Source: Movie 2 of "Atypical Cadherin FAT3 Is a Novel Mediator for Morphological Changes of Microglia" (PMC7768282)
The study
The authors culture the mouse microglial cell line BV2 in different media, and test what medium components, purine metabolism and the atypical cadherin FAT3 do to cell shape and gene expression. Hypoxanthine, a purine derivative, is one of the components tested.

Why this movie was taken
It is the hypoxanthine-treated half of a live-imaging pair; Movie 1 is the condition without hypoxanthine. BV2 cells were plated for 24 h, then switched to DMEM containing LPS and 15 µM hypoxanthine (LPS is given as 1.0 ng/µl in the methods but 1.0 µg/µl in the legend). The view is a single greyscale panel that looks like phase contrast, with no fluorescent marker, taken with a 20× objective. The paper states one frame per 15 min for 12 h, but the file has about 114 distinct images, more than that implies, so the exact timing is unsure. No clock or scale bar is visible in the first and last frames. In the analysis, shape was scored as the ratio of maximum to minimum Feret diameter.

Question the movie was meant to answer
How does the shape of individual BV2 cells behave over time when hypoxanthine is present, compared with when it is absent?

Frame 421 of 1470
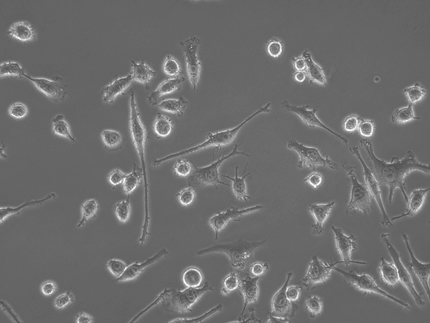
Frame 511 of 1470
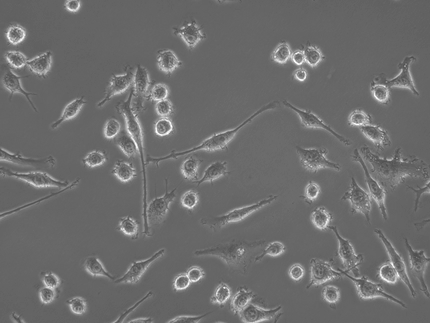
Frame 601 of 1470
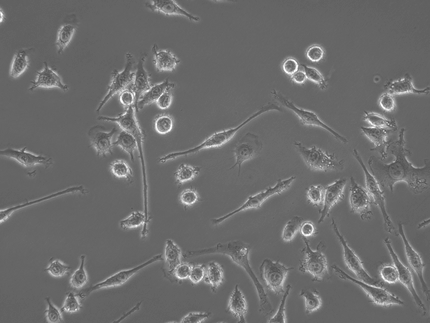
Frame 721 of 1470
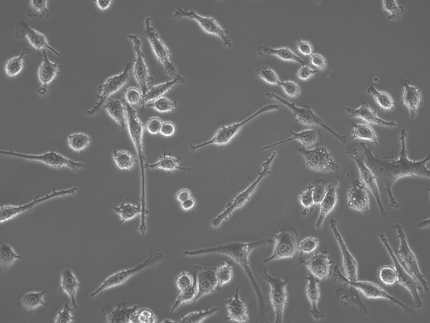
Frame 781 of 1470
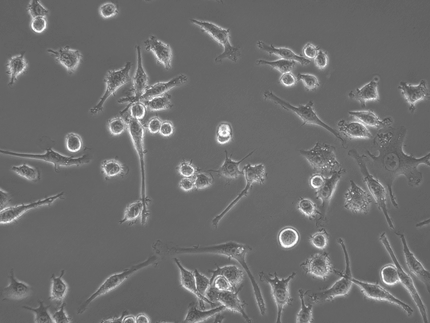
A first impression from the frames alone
The central bipolar cell keeps its length while both tips touch neighbours, then shortens after one contact is lost. Its right tip meets the tip of the diagonal spindle (a third spindle also ends there around 301-371). Its left tip reaches the longest cell's process and appears to touch it in the close-ups at 453, 494, 511 and 577. By 601 there is a clear gap, and the left end then retreats while the right end stays near the spindle tip until about 721. Length is therefore held during two-ended contact and lost only at the freed end. This suggests that some persistent elongation is bridging between cells, perhaps by cell-cell adhesion (the study's interest in FAT3 makes this testable), rather than a property of one cell. Pre-mitotic withdrawal is a real alternative because this cell divides by 811.

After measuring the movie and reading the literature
A bridging cell shortens, then divides
One long microglia-like cell that seemed to be held stretched between two neighbours had already stayed long with both ends free, and its later shortening ended in cell division, so touching neighbours is not needed to explain its length, although what caused the shortening is untested.

The cause of the shortening is untested: no cell-cycle, membrane or FAT3 label exists, and touching versus free tips were not compared over whole fields. All claims about bridging rest on one cell.

Movie 2 has 49 distinct images 15 min apart. As the first reader saw, the central cell's left tip, against the longest cell's process at 571, is 17 px away at 601 and about 45 px at 721. The right arm stays 64-68 px until 691, and total length falls from 144 to 95 px.

The earlier part of the claim fails. At 391 and 421 both tips are clear of their neighbours by about 7-14 px, yet the cell is still about 130 px long and then returns to 137-144 px. Two-ended contact is therefore not required for its length. Those two images are also its shortest between 361 and 571, so a small contact effect remains possible.

After the second detachment the cell becomes a sphere at 751 and a doublet at 781. Adhesion loss in G2, hours before mitosis, is known in other cells. My best guess is pre-division withdrawal, but only about 50%. Of three other cells elongated before division, one shortened over about an hour and two rounded within about 30 min. In an added census, 0 of 11 flagged large drops in Movie 2 led to division, some being segmentation errors. Ordinary retraction with a coincident division is about 35%; release by lost contact about 15%.

Free tips can persist: 3 of 3 examined did, though they were chosen rather than sampled. A lower spindle's tip held for 2.5 h with no neighbour; the longest cell's lower tip was clearly free for 1 h while retreating about 12 px; a tail in Movie 1 lasted about 2 h with possible brief touches. Substrate attachment would suffice but is inferred. Evidence the other way: in Movie 1 a tip leaves a neighbour and its cell later shortens without dividing, although it stayed long for several images first.

The source paper plots Feret ratio, not contact, and speculates about cell-cell interaction. One grey trace in Fig. 4B probably is this cell, dropping to about 1.1 at about 6.25 h when the cell rounds (ratio 1.1). If so, one of the four plotted hypoxanthine cells returned to "round" by dividing, a small caution about the retention metric. The match is inferred from four time points. Figures 1-3 and 5 do not show tip contact over time.

Overall this is an ordinary event: process dynamics ending in division, with a contact effect neither shown nor excluded.

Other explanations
1. Ordinary interphase retraction followed by a coincident division: about 35%. For: 0 of 11 flagged large drops led to division; the lower spindle shortens and re-extends repeatedly (Feret 104, 64, 96, 55, 65, 76, 110 px at 541-721). Against: here the decline is monotonic over five images and ends in rounding.
2. Loss of contact releases the tip (first reader): about 15%. For: order touch, gap, retraction; the end near a neighbour lasts longer; slightly shorter length when detached at 391-421; the Movie 1 event has the same order. Against: no collapse in the first detachment; the Movie 1 cell stayed long for several images after the gap; 3 of 3 free tips I examined (chosen, not sampled) held without a neighbour: lower spindle tip within about 6 px by eye at 571-871, 2.5 h; longest cell's lower tip clearly free at 391-511, 1 h, retreating about 12 px; a Movie 1 tail, about 2 h with possible touches at 451 and 601. Segmentation gives more scatter for the spindle tip (about 9 px), and it made a 30 px excursion at 541. At 15-min spacing the gap may be effect rather than cause.
3. Splice, drift or halo artefact: under 5%. Image blocks are evenly spaced; the neighbour's axis stays at x 141-143 at 421-661. My fixed-debris drift check failed.

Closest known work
Nearest: PMC7768282 (opened, source): same cells and probably the same trace in Fig. 4B; contact only speculated. Left as new: only the reading that one plotted drop is a division, and that contact was intermittent in this cell.
PMC6122981 (opened passages): adhesion complexes lost in G2, hours before mitosis, HeLa/U2OS; same kind of withdrawal, different cells, no bridging.
PMC7423972 (opened passages): review of mitotic rounding; adhesion falls from early prophase, same end state.
PMC5145874 (opened passages): LPS-induced bipolar BV2 elongation, 10-min time-lapse; no tip-contact analysis in the passages read.
PMC12882203 (opened passages): BV2 round/polarised transitions every 15 min; no contact analysis in the passages read.
PMC10104879 (abstract only): mitotic cells strengthen adhesion to adjacent cells; a possible reading of the retained right end, untested.

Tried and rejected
Not done, and needed for a causal claim: tip survival for touching versus free tips over whole fields (overlap, halos and 15-min steps make contact scoring unreliable); membrane, FAT3 or cell-cycle labels; perturbing a neighbour.
Done with limits: automatic Feret merges with neighbours in most contact frames; automatic neighbour axis wrong at 331, 361, 391 and off at 691, 721; debris drift check failed. Ring-template division search recovers the known case because the template was cut from it, so that is not an independent check. The drop census covers only 32 isolated long-cell steps in Movie 2 and 3 in Movie 1, counts 15-min drops rather than slow declines, and includes segmentation errors such as the longest cell at 241.
Corrected from my first report: Movie 1 does contain a partly similar event; the longest cell's clearly free interval is 1 h, not 2 h; a neighbour touches its shaft at 301 and lies close to its tip at 331-361. Searches found no direct match for contact-dependent BV2 process lifetime.

